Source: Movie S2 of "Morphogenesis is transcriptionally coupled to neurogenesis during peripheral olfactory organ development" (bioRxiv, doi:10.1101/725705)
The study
The authors film living zebrafish embryos while the olfactory organ takes shape and ask whether Neurog1, a transcription factor needed for making early olfactory neurons, also has a role in the cell movements that shape the organ. They compare mutants with control embryos.

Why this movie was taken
It is the neurog1 mutant (neurog1hi1059, labelled neurog1-/-) counterpart of a control movie, for looking at the whole tissue. One embryo carries Tg(-8.4neurog1:GFP); green marks cells in which the neurog1 regulatory sequence is or was recently active, used as a short-term label for progenitors of early olfactory neurons. No label in the frames shown says which green cells are olfactory. Single panel; confocal stacks of the anterior neural plate and flanking ectoderm, from 12 to 27 hours post-fertilisation, one every 7 min. The printed clock runs from 0:00:00 to 14:49:60 (h:min:s). Scale bar 40 µm.

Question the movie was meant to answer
Without working Neurog1, how do the GFP-labelled cells move, and how do the position, shape and head-to-tail length of their groups change over time?

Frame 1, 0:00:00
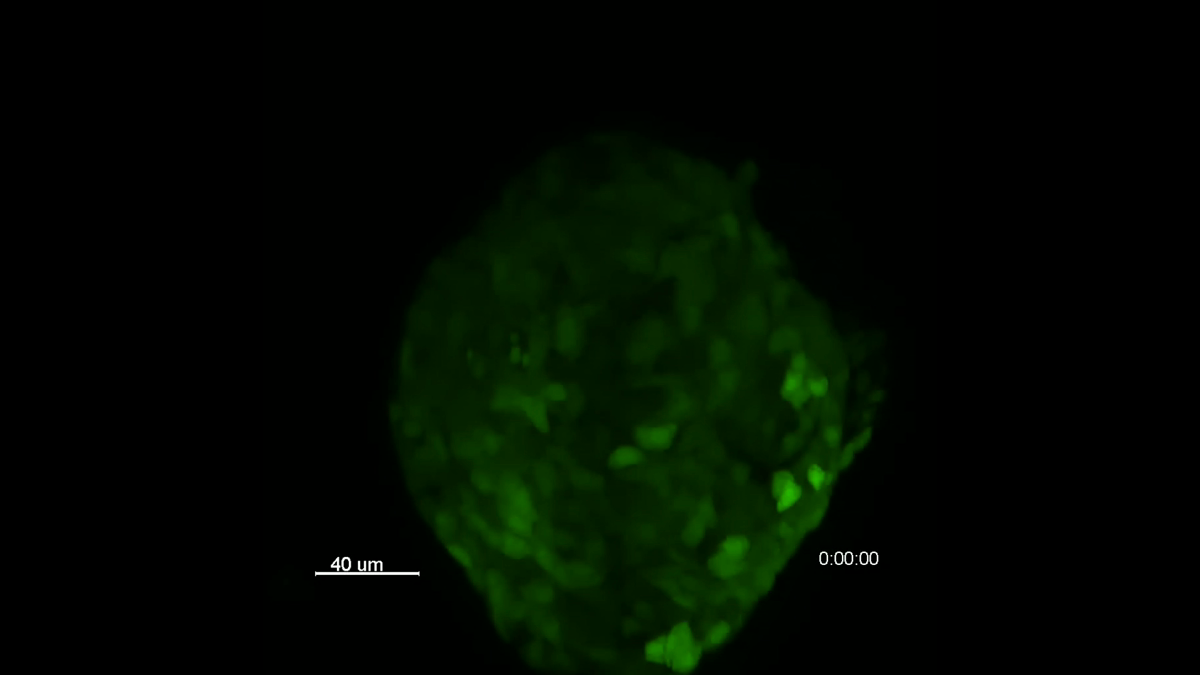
The zebrafish head at 12 hours post-fertilisation is still a neural plate bordered by ectoderm that contains the future olfactory organs. In normal embryos, olfactory progenitors form a long, loose band along each side of the anterior neural plate. The bands shorten along the head-to-tail axis into two compact placodes, mainly between about 15 and 21 hours, a process known from other work to need Cxcl12-Cxcr4b signalling (PMC5561127). Neurog1 drives some of these progenitors to become early olfactory neurons. This embryo lacks working Neurog1, but the transgene's regulatory sequence can still drive GFP, so cells that tried to enter the programme can be followed. The test is whether they still gather and shorten their groups.

At the start, most of the tissue carries only faint GFP. The brightest cells are scattered singly or in small clumps, mainly along one outer flank and at the rear, with no recognisable pair of bands. In the control film, a faint line of cells already borders each side of the neural plate at this clock time. Two adjacent, moderately bright cells lie near the middle and could be recent sisters, though no division is seen. A few tiny bright specks on the dimmer side could be debris. The left-right imbalance may reflect a tilted embryo rather than biology. Some bright outer cells could belong to other neurog1-expressing populations, such as trigeminal precursors, so olfactory identity remains open.

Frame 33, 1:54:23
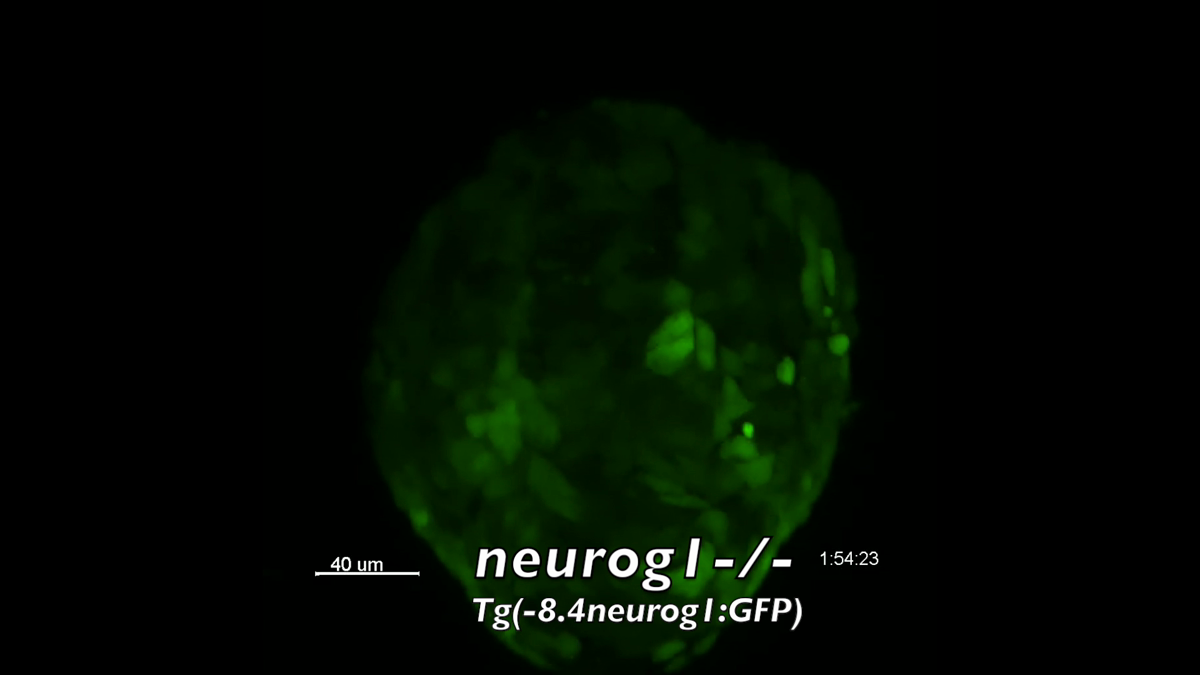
The labelled tissue is sweeping toward the front of the head as a sheet while a few GFP-labelled cells probably die. By 1:54, cells on both flanks and near the midline have moved forward together by about 30-50 µm, whereas the head's front edge advances less than 20 µm. Olfactory and forebrain cells are known to flow forward together in early somite stages (PMC5561127), although turning of the mounted embryo could add to the shift. Because all regions share it, this movement is not convergence of the olfactory cells.

Between about 0:39 and 0:57, a bright cell or small cluster on the brighter flank breaks into several small, rounded, intense bodies. Most are gone by 1:54, when one still sits among dimmer cells. Small bodies also lie on the dimmer side during the first hour and then fade. This fits apoptosis followed by clearance by neighbours or phagocytes, although no death marker is present. Loss of Neurog1 might favour death, but this embryo alone cannot show that.

The two central cells separate slightly, stretch, touch by 1:15 and end in a tight group of narrow, aligned cells, which may belong to the neural plate or its border. On the opposite flank, dim GFP cells become a more distinct patch, possibly early gathering. Paired compact placodes are still absent, and the title hides the rear tissue, so group length cannot be judged.

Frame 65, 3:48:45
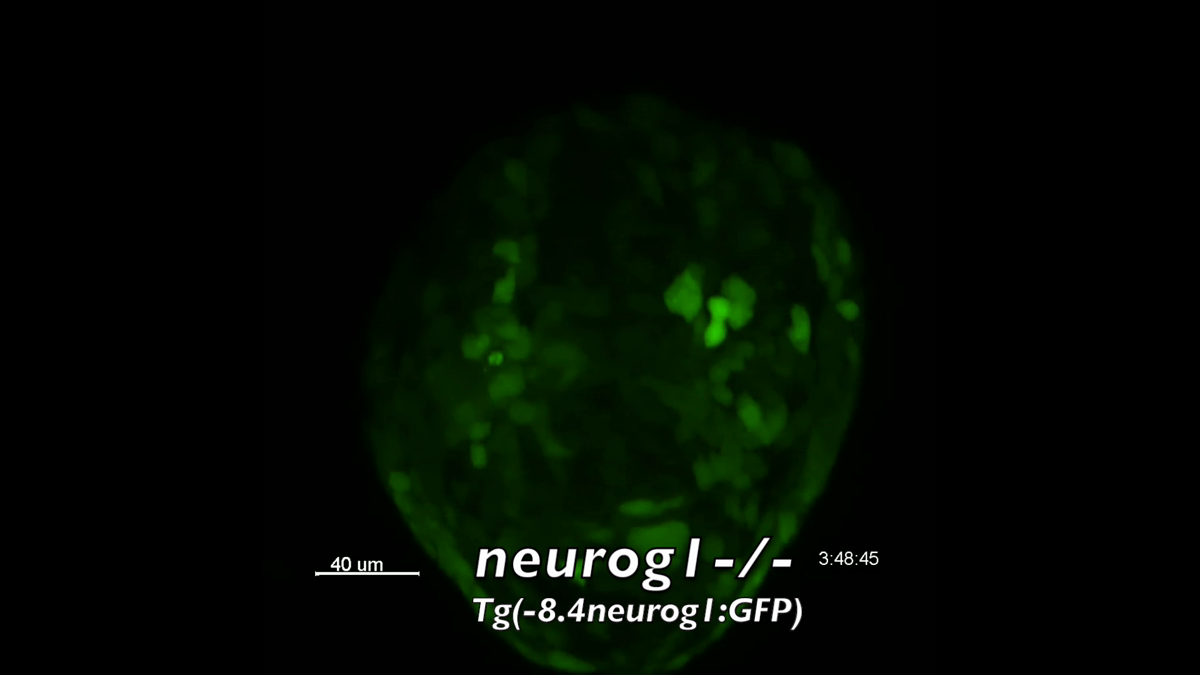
Without working Neurog1, cells on both flanks still switch on the transgene and become arranged in two loose bands, which look like olfactory progenitor bands before convergence, though identity remains unproven. On the formerly dim flank, a diffuse patch resolves between about 3:09 and 3:31 into a string of separate, brighter cells. GFP accumulation, cells moving apart, or both could explain this. The readily visible part of each band spans roughly 80-90 µm, with no clear shortening, and dimmer cells lie farther forward. At the same clock time the control film already has dense, bright bands with many more cells, so this embryo's bands are late or sparse. The shared forward flow slows to about 5-17 µm over this interval.

The tight central group moves outward and loosens into the front of the opposite band. A narrow dark gap comes to separate its innermost cell from the others, so the group may have straddled the border between neural plate and olfactory ectoderm. Two of the outer cells brighten and form a dumbbell, either touching neighbours or one constricted cell; no division is resolved.

The intense body from before moves outward and fades by 3:09, as expected for debris being cleared. Small intense bodies appear within the other band by 3:31, consistent with further death there.

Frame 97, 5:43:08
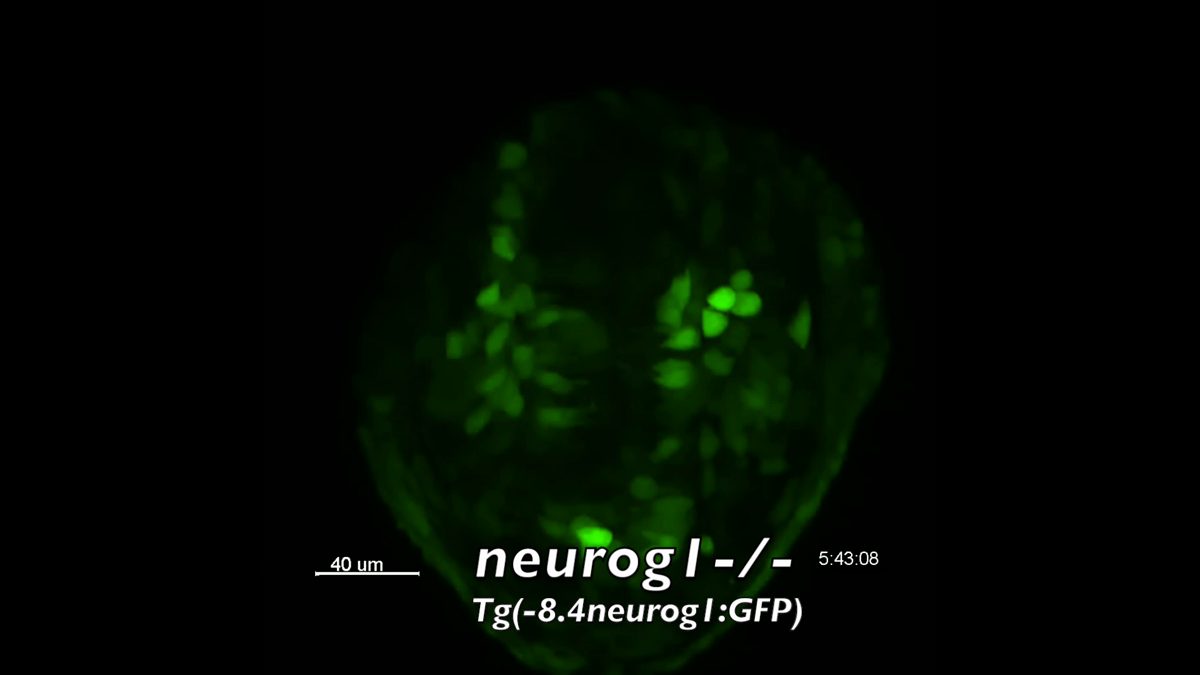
The flank cells are sorting into a more orderly pattern, and GFP now appears in a second population on their inner side. On both sides, wedge-shaped cells brighten one by one from about 4:28, tapering toward the midline. This shape suits neuroepithelial cells or newborn neurons in the forebrain wall, so the inner cells are probably brain rather than olfactory and should be left out when judging placode shape.

In the more orderly outer band, the rearmost-to-foremost span of the previously bright cells falls from about 84 to 71 µm, mostly because one end moves inward. That is modest convergence at most, and dim cells beyond the other end brighten, so the whole labelled string remains over 100 µm long. Loss of Neurog1 has not stopped movement, but no compact placode exists yet.

The dumbbell resolves into two cells by 4:46; its long persistence favours touching neighbours over cytokinesis. Fragments appear beside both flanks around 4:28 and largely vanish by 5:43, consistent with further death and clearance.

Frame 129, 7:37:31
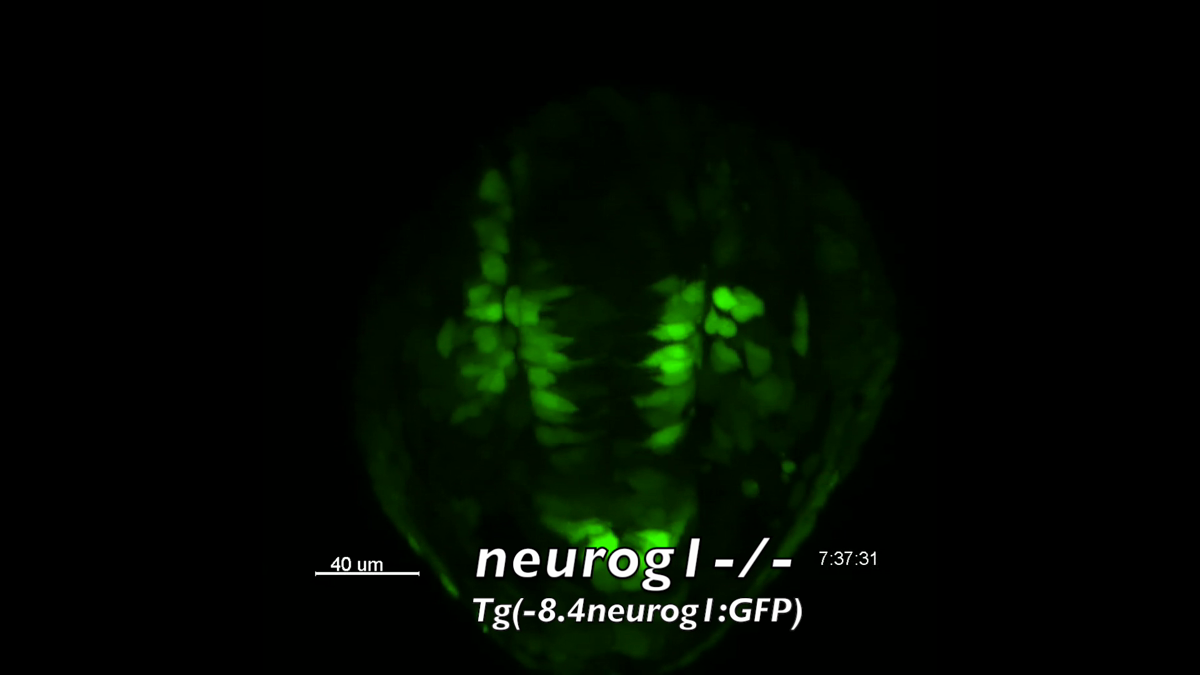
The forebrain wall is probably now producing neural progenitors or newborn neurons on both sides, with the transgene switching on without working Neurog1. The few wedge-shaped inner cells become two mirror-image columns, each about 60-65 µm long, and send thin processes toward the midline, as apically attached neuroepithelial cells do. A dark boundary now separates them from the outer cells, strengthening the brain interpretation.

The outer, putatively olfactory cells are converging, but slowly. In the longer band, the end-to-end distance between cell centres falls from about 103 to 86 µm, mainly because the single file at the front moves back toward the main group, with a smaller forward shift at the rear. The inner columns do not shift the same way, so drift is unlikely. The front file is still strung out.

Some labelled cells divide. On the other side, a far-lateral cell rounds up and becomes two by 6:12, and one of the bright outer cells is replaced by two at the same time. A third, pear-shaped cell rounds up by 7:19 and becomes a two-lobed pair by 7:27. GFP-positive olfactory cells also divide in normal embryos, and blocking proliferation there does not disturb placode shape (PMC5561127), so division need not drive the gathering. Small round bodies behind this group persist for over an hour, perhaps uncleared debris.

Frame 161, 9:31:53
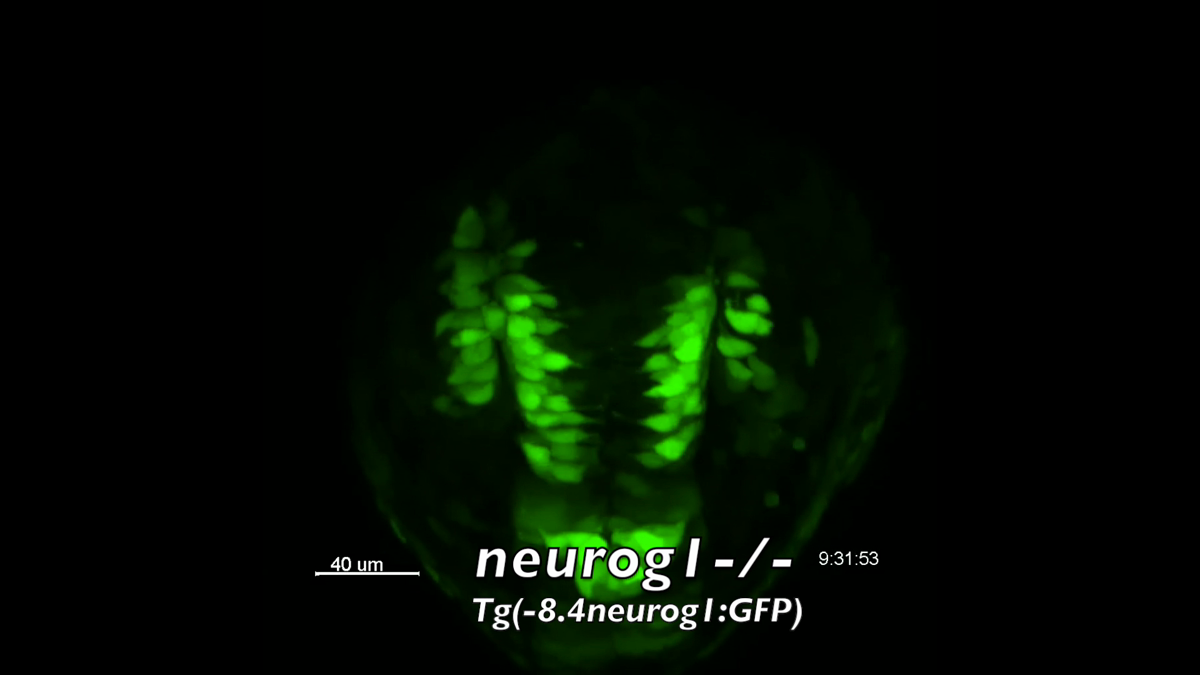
The longer putatively olfactory group is now clearly converging, so its cells can still gather without working Neurog1. Its end-to-end length between cell centres falls from about 86 to 65-70 µm. The once-single file of anterior cells moves steadily back toward the main group, by more than the small shift shared with the forebrain columns, and outward into a broader group. A trackable cell at its tip has been moving back at roughly 7-8 µm per hour, about as fast as front cells in the control film, so these cells can move at a normal pace by this stage. What pulls them is not visible; residual Cxcl12-Cxcr4b signalling is one possibility. The group is still elongated, whereas both control groups are nearly compact at this clock time.

On the other side, about six bright cells stay loosely spaced beside a dim patch. The two lobes of the probable division blend into one broad, tapered profile by 8:16, so the daughters may overlap in depth. Tiny bodies appear outside the longer group around 8:34 and soon vanish, consistent with limited death and clearance.

The forebrain columns brighten, become several cells thick and extend, probably as more progenitors activate the transgene. Their processes still reach toward the midline.

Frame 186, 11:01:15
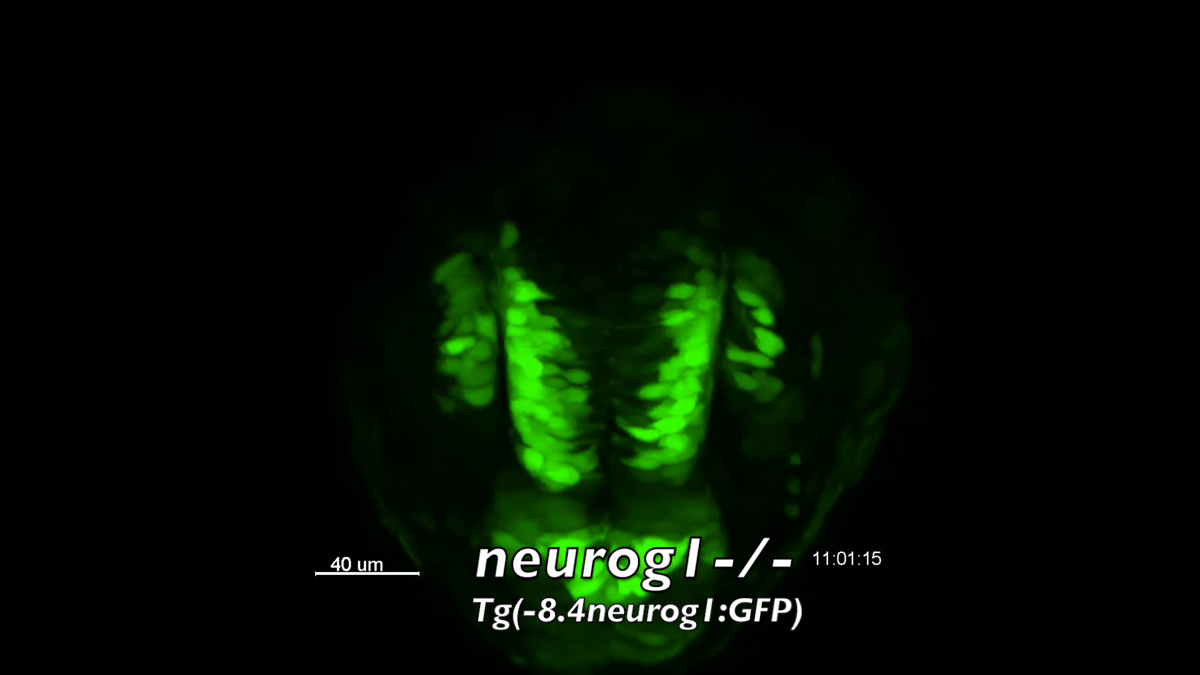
The longer putatively olfactory group is now compacting into something placode-like, so convergence continues without working Neurog1. Its end-to-end length between cell centres falls from about 65 to 50 µm. The anterior cells move back toward a nearly stationary rear, at roughly 10 µm per hour, while the neighbouring forebrain column extends the opposite way, which argues against drift. By 11:01 the loose front file has merged with the main group into a block. In the control film the front edge settles roughly an hour earlier, so the end of convergence is modestly late here. On the other side, a dim front patch closes on the bright cells, which keep a similar span but turn into a slanted stack of elongated cells, perhaps becoming epithelial. Both groups are now roughly level and similar in length.

The forebrain columns thicken toward the midline and lengthen, consistent with more cells activating the transgene; some tapered cells still reach the midline. Three small rounded bodies now lie behind the shorter group, possibly remnants of dying cells, but their origin is not visible.

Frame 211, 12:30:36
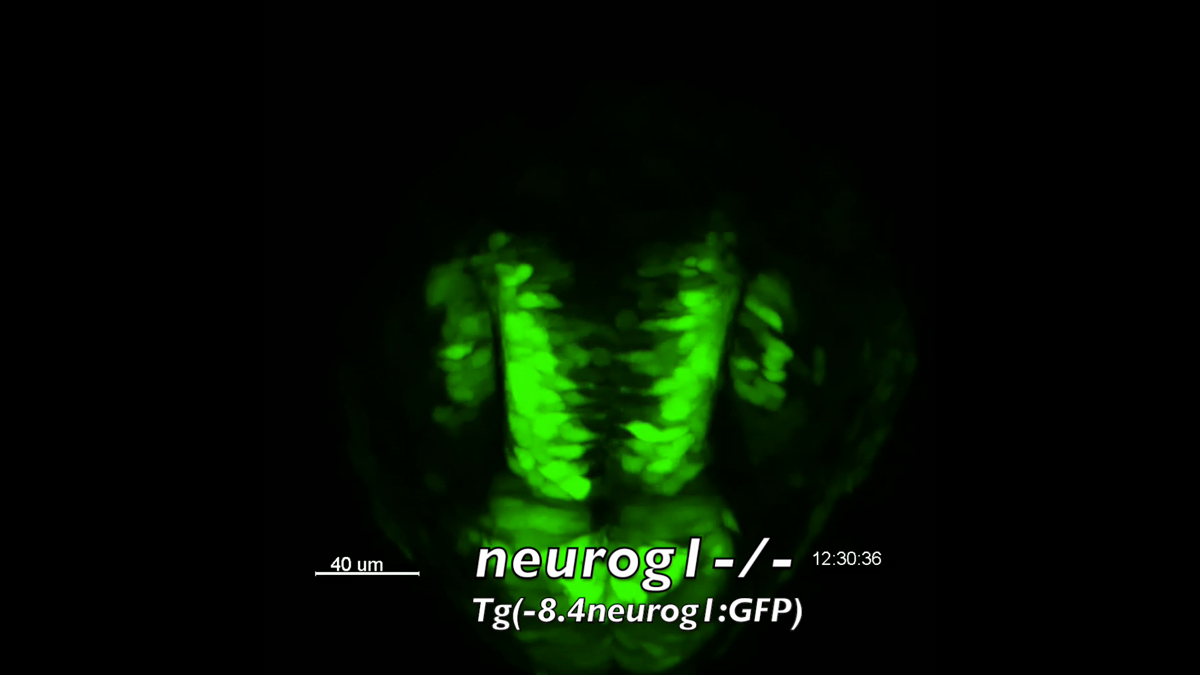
Convergence of the putatively olfactory cells has largely levelled off, leaving two compact, placode-like groups that assembled without working Neurog1. The longer group stops shortening and stays about 60 µm from edge to edge, with a few dim cells still trailing behind. The other shortens only slightly, from about 56 to 52 µm, keeps its slanted stack of elongated cells, and moves outward by about 3 µm, apparently farther than the neighbouring forebrain wall. That fits the lateral step that follows convergence in normal embryos, when cell bodies move away from the brain (PMC5561127), although shared tissue growth probably contributes. The longer group also dims, most at its front, while the forebrain stays bright; its cells may be reducing transgene expression as older GFP decays, although a change in depth could contribute.

The forebrain columns gain tapered cells reaching toward the midline, especially near their front ends. By 12:30, dim rounded cells sit close to the midline, perhaps neuroepithelial cells rounding up apically to divide, but no division is seen. Of the three bodies behind the shorter group, two shift toward the nearby dim tissue and fade by about 11:40, and the third fades by about 12:20. This is consistent with debris clearance, though movement out of the imaged depth is possible.

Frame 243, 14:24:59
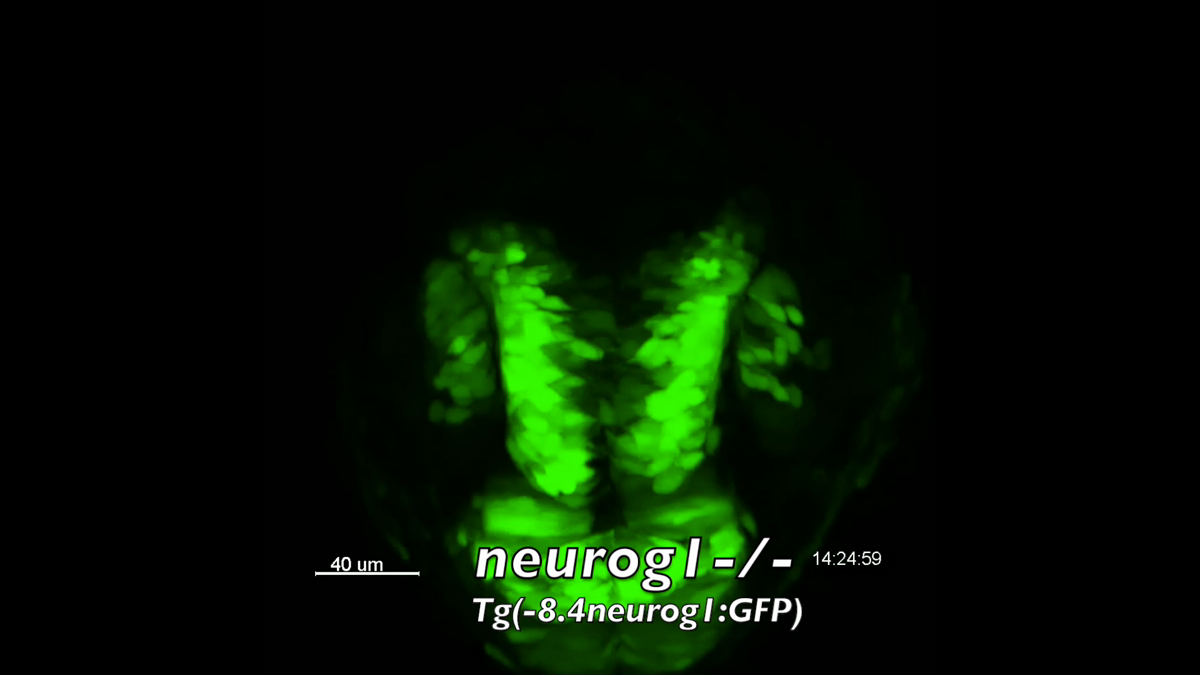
Convergence has stopped at this scale. The two putative olfactory groups assembled without working Neurog1 hold roughly steady head-to-tail lengths, about 63 µm on one side and 53-54 µm on the other. The control film's groups are larger at this time, at 80-90 µm, with many more labelled cells, so the endpoint here is compact but sparse. The shorter group still remodels: its bright cells dim by about a fifth and separate into slanted, elongated profiles with dark gaps between them. They may be polarising into an early olfactory epithelium, or unlabelled or dimming neighbours may fill the gaps. The longer group keeps fading slightly, with a few rounded cells at its rear edge.

The forebrain wall keeps adding GFP-positive cells, and its columns fill inward toward the midline. One cell body lies near the midline by 13:27, looks compact at 13:45, then tapers again. That fits interkinetic nuclear movement, but no daughters are resolved. Small labelled cells accumulate at the columns' front ends and spread outward around the olfactory groups' front edges; their identity is uncertain. The transverse brain domain behind the columns brightens, especially on one side, probably through continued transgene activation.

